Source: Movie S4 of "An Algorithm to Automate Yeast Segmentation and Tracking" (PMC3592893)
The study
The authors present software that outlines and tracks individual budding yeast (Saccharomyces cerevisiae) cells in time-lapse phase-contrast images, and test it on cells grown under different conditions.

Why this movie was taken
It tests the software on cells exposed to mating pheromone (α-factor). Cells grow in a microfluidic flow cell in synthetic medium with 2% glucose at 30°C. After 90 min of growth they receive 240 nM α-factor for 30 min, then 3 nM for 450 min. The strains listed are W303 background and lack BAR1; which one is filmed here is not stated. Both panels show the same field in false colour: left, phase image with the software's outlines ("segm. + phase"); right, phase image only. No fluorescence is shown. The meaning of the outline colours is not stated. Cells were selected in the last frame and tracked backwards, but the movie's clock runs forwards. One frame every 3 min, 0 to 567 min; no scale bar.

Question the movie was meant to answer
What do the cells' shape, size and number do over the course of the treatment, and how well do the outlines match the cell borders?

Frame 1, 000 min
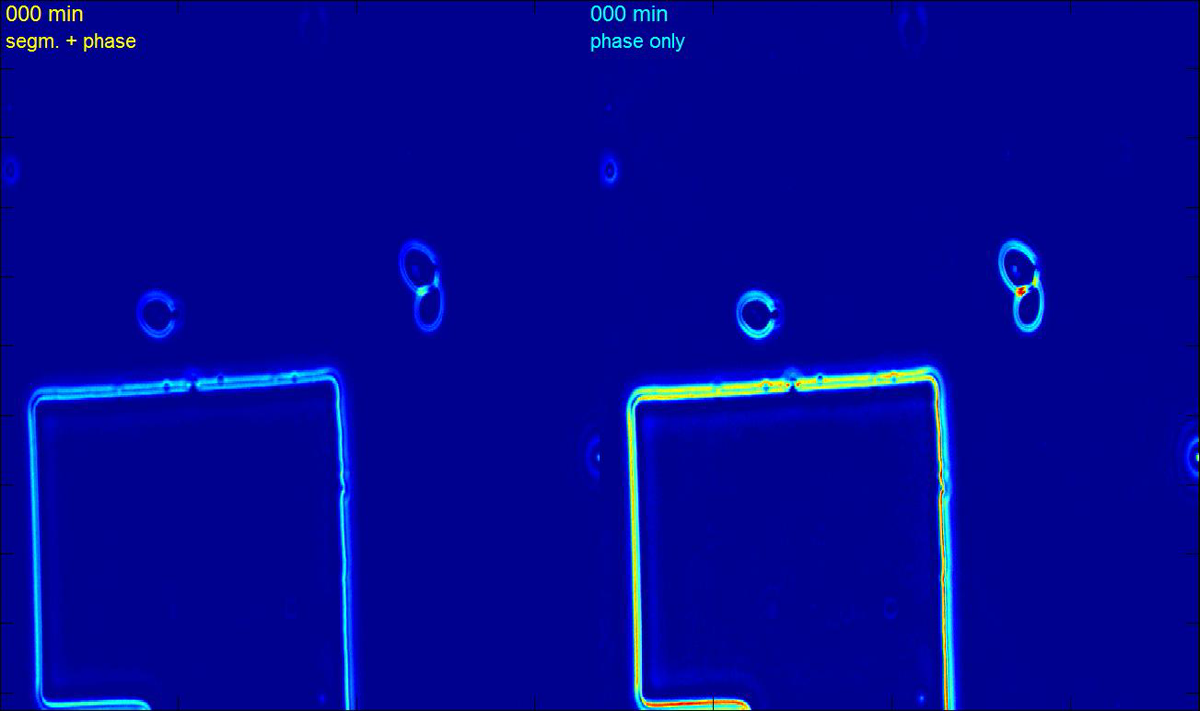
These budding yeast are growing freely before any pheromone arrives, and only a few founder cells are present. Each normally passes Start in G1, uses Cdc42 to direct secretion and wall growth to one site, and builds a bud there that becomes a daughter. In MATa cells, which these must be if they respond to α-factor, the receptor Ste2 works through a G protein and a MAPK cascade. Fus3 activates Far1, which blocks the G1 Cdk and helps redirect Cdc42, so an arrested cell grows a mating projection (a shmoo) instead of a bud. Without the Bar1 protease, cells cannot degrade α-factor this way, so even low doses should persist. The experiment asks how growth, division and shape respond to a strong pulse at 90 min followed by a weak, long exposure.

One rounded cell sits alone, its halo interrupted on one side by a small dark nub, probably a young bud. Nearby, a larger oval cell touches a smaller one, most likely a mother with a large bud or recently separated daughter; phase contrast cannot show whether cytokinesis is complete. The larger cell's halo is also broken on one side, possibly another emerging bud. The straight-edged structure is part of the flow cell. No distinct segmentation outline is visible on the cells yet, so the fit cannot be judged.

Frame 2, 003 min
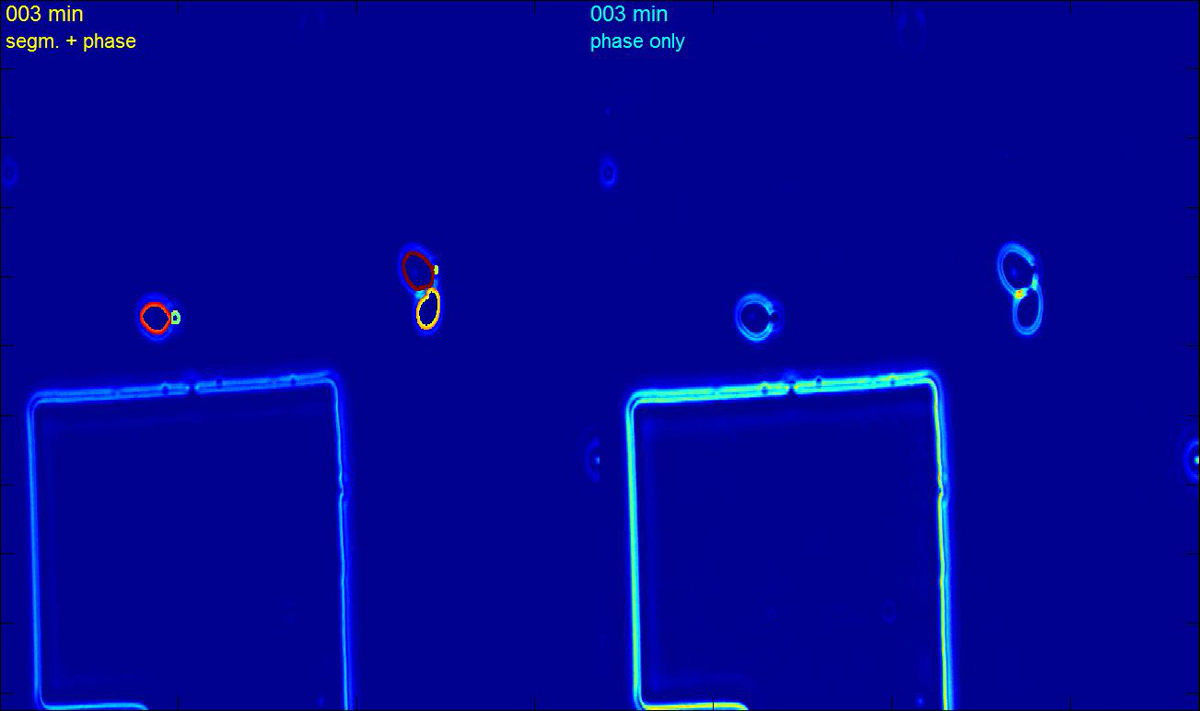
The cells keep growing without pheromone, and three minutes is too short for visible growth. Their shapes are essentially unchanged, and the fainter halos probably reflect focus or display scaling.

The outlines now strengthen the young-bud reading: the nub on the round cell and the speck on the larger oval cell are each segmented separately. Because tracking ran backwards, each was presumably linked to a cell seen later, although such tiny outlines could still be errors. If the speck is a bud, the smaller neighbour is more likely a finished daughter than a large bud, since a yeast mother normally makes one bud at a time. The mother would then have passed Start again while her daughter shows no bud. This fits the longer G1 known in budding yeast daughters, which are born small and must grow before G1 cyclins overcome Whi5.

The main outlines follow the cell bodies just inside the halo, with a small notch in the daughter's outline at the contact.

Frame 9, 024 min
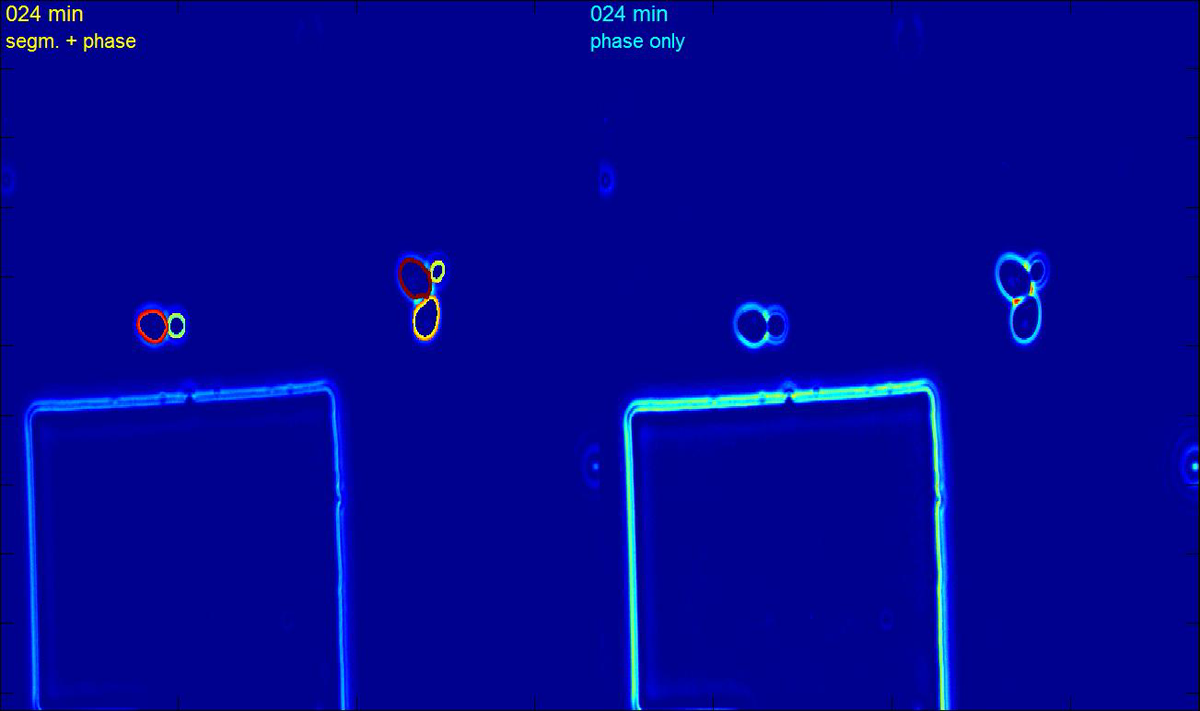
Both mothers are now past Start and send most of their growth into their buds. The nub on the round cell and the speck on the oval cell enlarge steadily into small rounded bodies with their own halos, while the oval mother's outlined area changes by less than 10% and the round mother's by about a fifth. This confirms both as buds rather than outline errors, with the round cell's bud slightly ahead.

In budding yeast, actin cables and the myosin Myo2 carry secretory vesicles into the bud, while septins at the neck help keep growth there. The buds' rounded shapes suggest that wall growth is spreading over their surface rather than staying at the tip, though phase contrast shows no polarity proteins.

The finished daughter still has no bud, but she keeps enlarging and lengthening, by roughly a fifth or more in area in 21 min, although a thick early halo makes the exact gain uncertain. That is what a small daughter in G1 should do before she can pass Start. If cycles last about 90 min, the two buds may be finishing division around when pheromone arrives.

The outlines follow the enlarging buds well, and the notch in the daughter's outline has gone.

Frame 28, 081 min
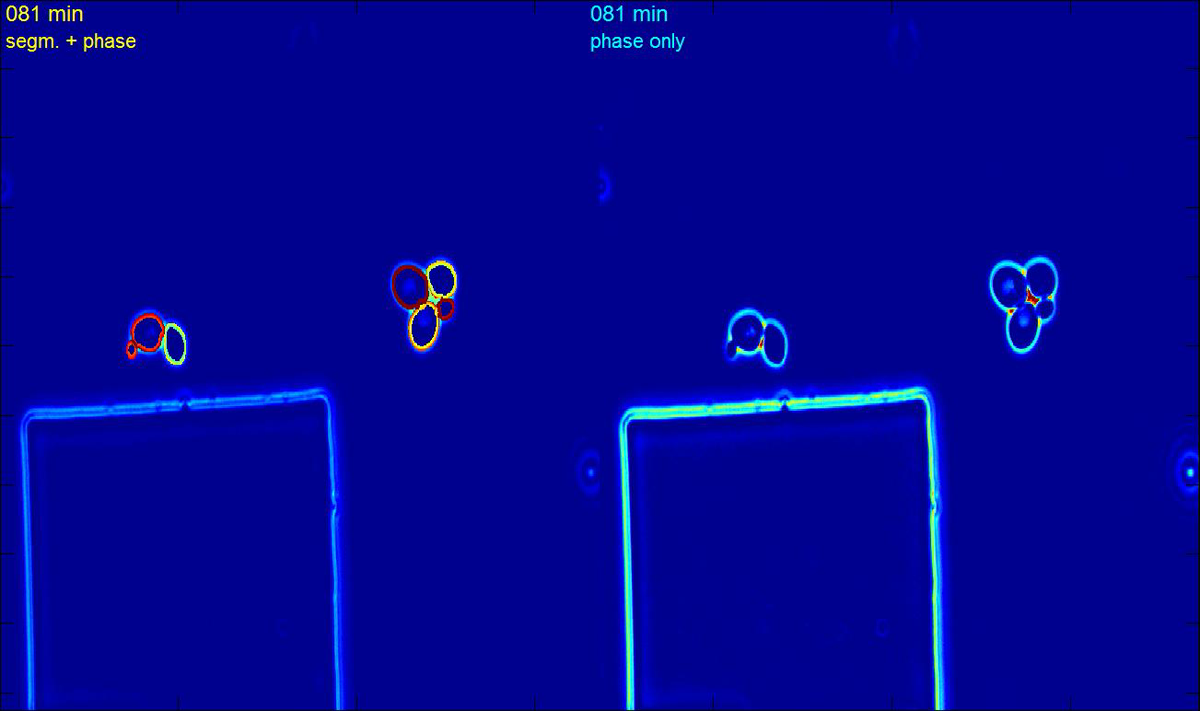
Both mothers have probably completed division, and a new round of budding has begun just before pheromone. The two buds grew fastest until about 40-48 min, reaching roughly half the founding daughter's outlined area by 54 min. By 57-60 min both had pivoted against their mothers, suggesting that cytokinesis had finished and wall-degrading enzymes were loosening the septum, though phase contrast cannot show this. My earlier estimate of division near 90 min was therefore late.

By about 69 min the round mother has a new bud on the side away from her daughter. Haploids usually bud beside the last site, but W303 commonly carries a *bud4* mutation that weakens this axial pattern. At about the same time another bud appears between the older and newer daughters of the oval mother. The older daughter is its likelier parent: she grew steadily through G1 until about 54 min and then stopped enlarging, as a cell does when its growth moves into a bud, while the newer daughter keeps swelling. The neck itself is not resolved.

These budded cells have passed Start, so α-factor should let them finish this cycle before arresting them in G1. The outlines separate all seven bodies, including both small buds.

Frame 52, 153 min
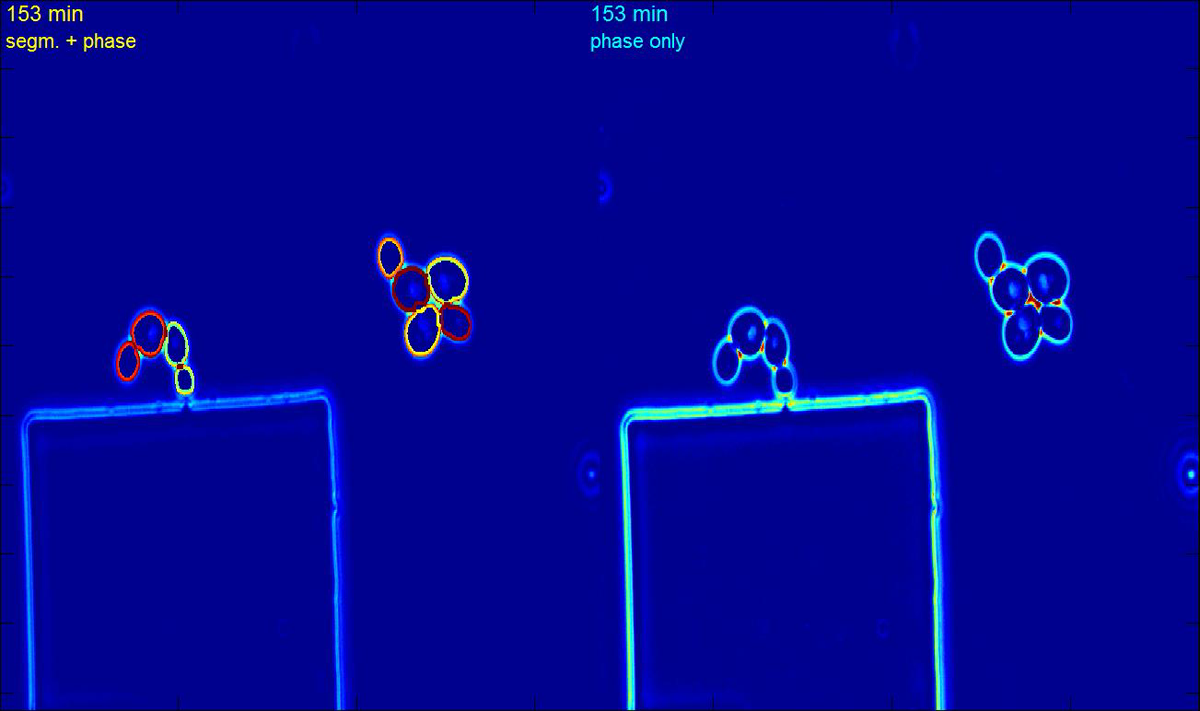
Cells already past Start keep building buds through the strong α-factor pulse, while G1 arrest is probably taking hold in others. The last two buds were already being prepared when pheromone arrived. The halo of the round mother's daughter opens at her bud site by 87 min, with a nub by 93 min, and the oval mother's opens by 90-93 min, with a nub by 99 min. Far1 blocks cells only before Start, and cells past it are insensitive to pheromone (PMC2797597), so both had very probably committed before the pulse. Rounded bodies on narrow necks suggest buds rather than shmoos.

No further bud begins from about 100 to 153 min, and the existing buds grow quickly at first, then more slowly. One unbudded cell beside the oval mother nearly doubles in outlined area from 81 min, as expected when growth continues without Start, but it has no clear projection yet. The founding daughter behaves differently: she stays the same size until about 100 min while the bud beside her grows, then enlarges by about 40%. This supports her as that bud's parent and suggests that she has divided and resumed G1 growth.

Nine bodies are now separated, the bud of the round mother's daughter being outlined from 108 min.

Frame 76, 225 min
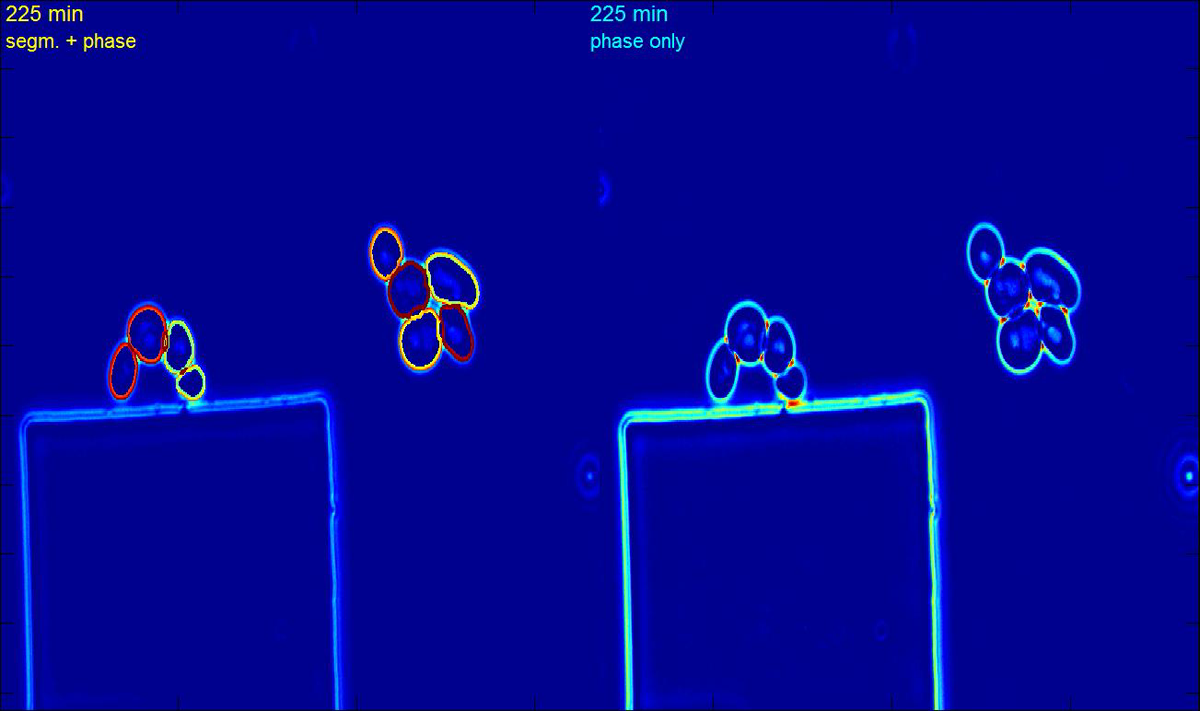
The cells apparently stay arrested in G1 while still growing, and several direct that growth along one axis. No new bud has appeared for about 130 min, well beyond the roughly 70 min between the round mother's earlier buds, and the count stays at nine, although phase contrast carries no cell-cycle marker. The drop to 3 nM has therefore not released them. In other work, nearly all cells without Bar1 shmoo rather than bud at 2 nM, about twice the threshold of that switch (PMC4831791).

All nine cells enlarge, by about half in outlined area for the two mothers and the founding daughter and about twofold for the smallest cells. The swelling unbudded cell changes from round to a broad oval, clearly from about 189 min. Its neighbour, born between it and the founding daughter, and the round mother's most recent bud also lengthen steadily, the latter by about half. None has a narrow shmoo tip. In other work, intermediate pheromone gives such elongated growth (PMC5546706), probably because Cdc42 polarity is broad or wandering.

The small cell beside the chamber wall widens and pivots, suggesting separation, though confinement could also turn it.

The outlines follow the elongation closely, with slight jaggedness at cell contacts.

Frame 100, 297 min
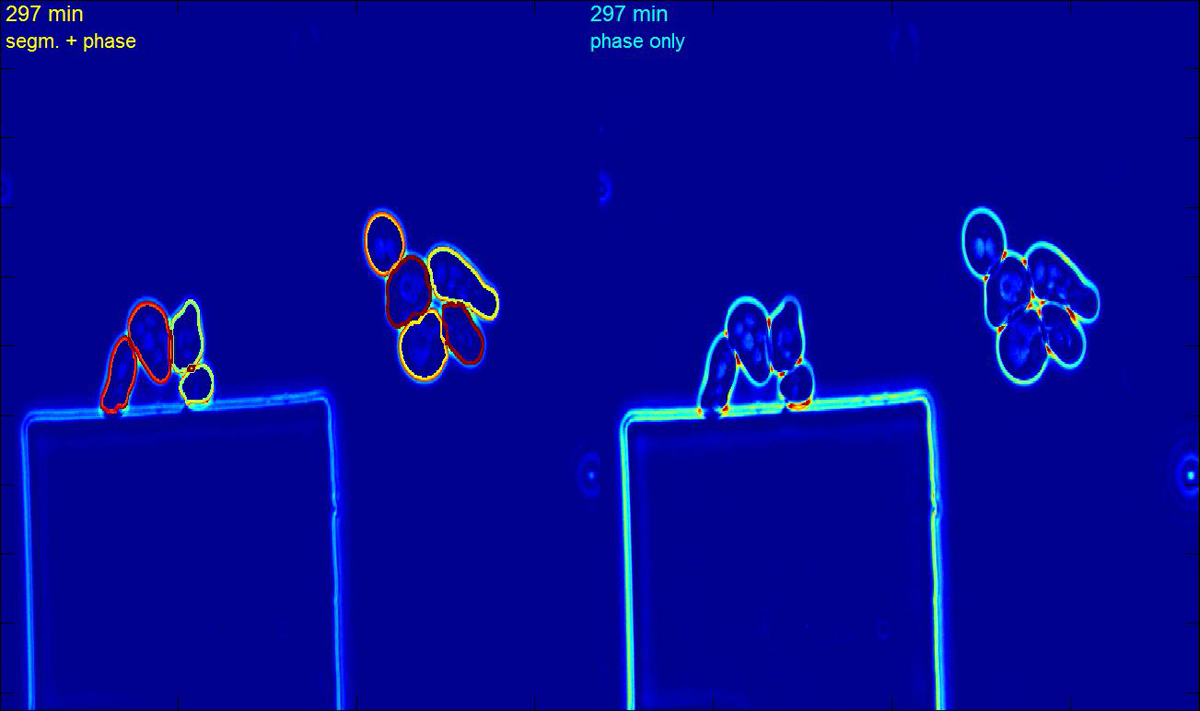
Three of the nine arrested cells now narrow their growth from broad elongation to mating projections, so clear shmoos appear after two and a half to three hours at 3 nM. The swelling cell tapers at its outer end from about 273 min and clearly by 285 min. The round mother stretches toward the chamber wall into a blunt point, and her daughter draws out a slimmer tip on the side away from the wall by 297 min. Each tip runs smoothly into its cell body without a neck, which favours a shmoo over a bud.

Polarity has probably settled in these cells, with Cdc42 and actin cables holding secretion at one patch per cell. The tips point in different directions, as expected if pheromone is uniform and gives no gradient to follow. The cell nearest the wall and the outlying cell of the other cluster enlarge but stay rounded. So does the founding daughter, who gains about a third in area without any tip.

The count remains nine with no new bud, so G1 arrest apparently holds. The round mother's most recent bud lengthens until it meets the wall, where its halo merges with the wall's and its outlined tip is less certain. The other projections are followed well.

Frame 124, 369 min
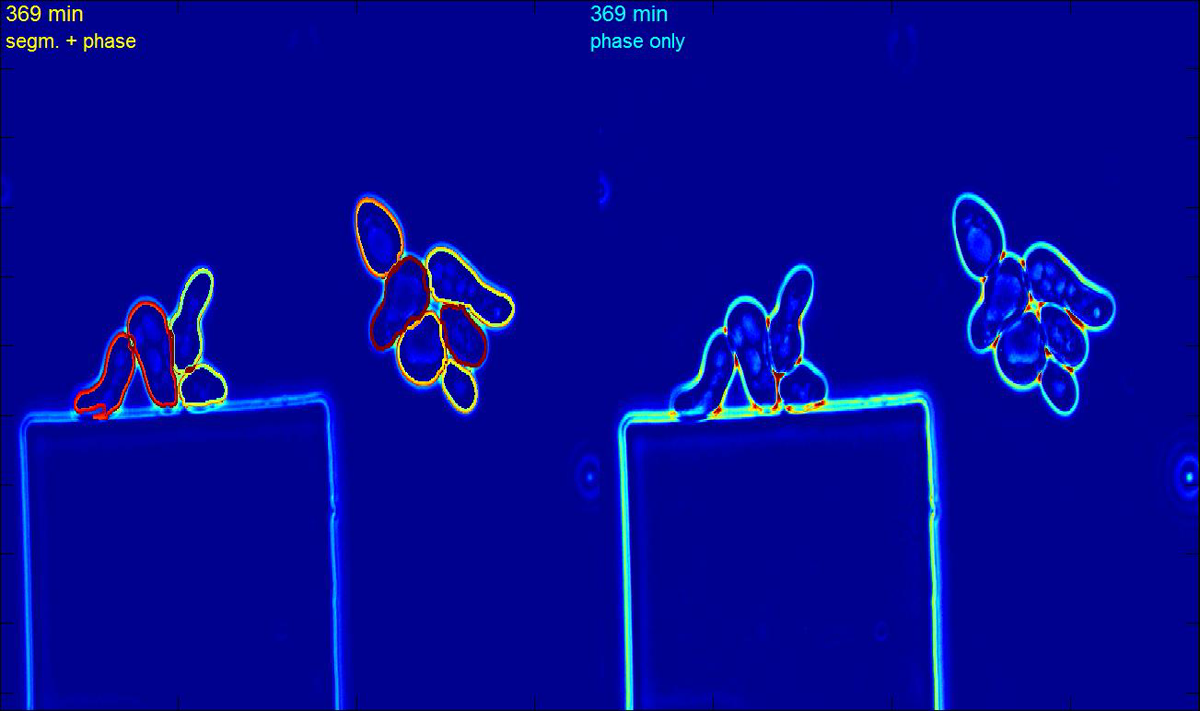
One cell escapes the G1 arrest at 3 nM while most of its neighbours extend mating projections. In the oval mother's cluster, the founding daughter's halo opens at 300 min, beside the cell born between her and the swelling cell, and a small body stands there by 306 min. It grows quickly until about 345 min, then more slowly. Its pinched-off base marks it as a bud, the first in about 200 min, bringing the count to ten. The founding daughter is its likely parent: the gap is in her wall, and her own enlargement, a third in the previous 72 min, almost stops as the bud grows. She has made no projection, which fits other work at low pheromone, where cells that had shmooed did not bud afterwards (PMC4831791). Probably G1 cyclin-Cdk activity there outran weak Far1 inhibition; Cln2-Cdk also inactivates Ste5 and promotes Far1 degradation (PMC2797597), making the switch decisive.

The other older cells remain unbudded. The round mother's daughter lengthens by nearly half, the swelling cell's tip advances, and the oval mother pushes out a new lobe. The outlying cell, rounded before, now elongates and tapers, so commitment to polarity varies in timing.

The round mother reaches the wall, and her most recent bud bends along it, probably deflected mechanically. There its outline becomes jagged and doubles back, while the new bud is outlined from 300 min.

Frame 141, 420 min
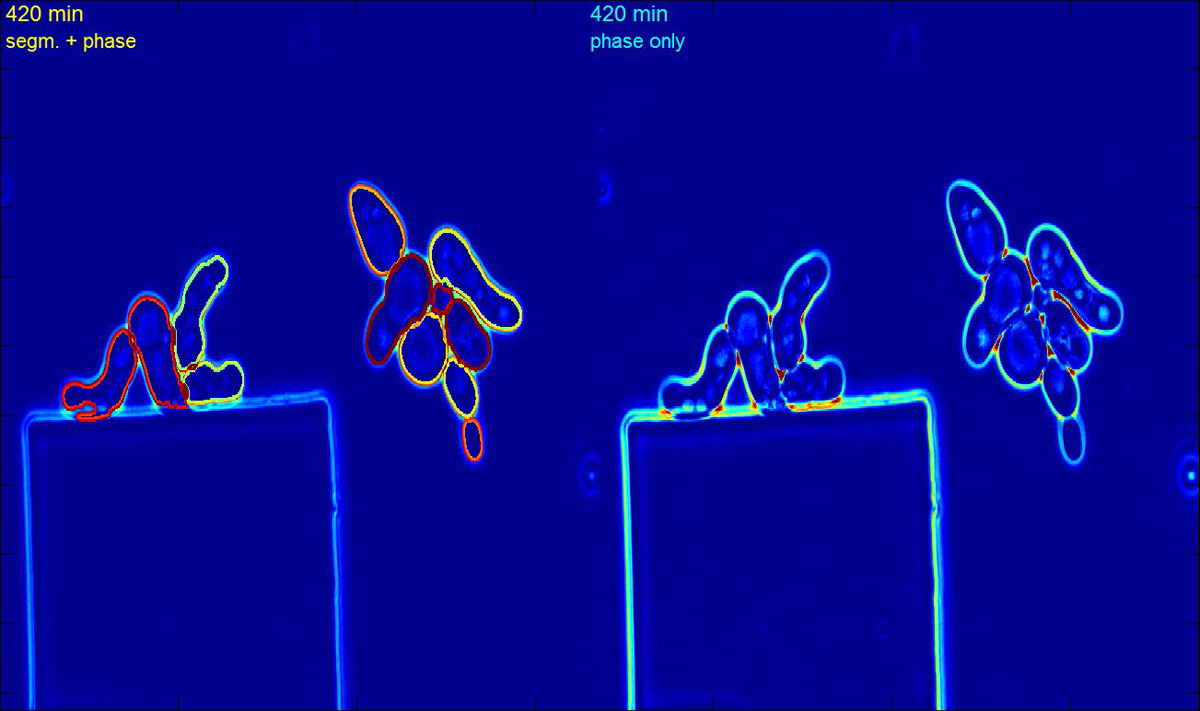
The escape from arrest now continues in two generations. The bud that emerged at about 300 min carries its own small bud at its outer end by 384 min, and this enlarges quickly into a narrow oval by 420 min. The pinched junction favours a bud over a shmoo. The parent was therefore probably a separate daughter that passed Start about 80 min after emerging, although it was still small, and its own area barely changes while its bud grows.

At the same time the founding daughter's inner end pushes into the gap at the cluster's centre. By about 393-399 min the part in the gap is pinched, and by 411 min a boundary crosses it, so it is probably her second bud, again about 80 min after the first. Her body stays the same size meanwhile, and the swelling cell shifts outward as if pushed. Far1 restraint therefore seems weak in this mother and her daughter, perhaps because of cell-to-cell differences in Far1 or signalling at 3 nM.

Other cells stay polarized. The previously rounded cell at the wall extends a broad lobe along it, the oval mother's lobe lengthens, and the round mother's daughter lengthens and curves, perhaps as its polarity site drifts. The count is probably twelve. The central bud is outlined from about 387 min; outlines remain least reliable at the wall, where the round mother's tip and her bud's are confused.

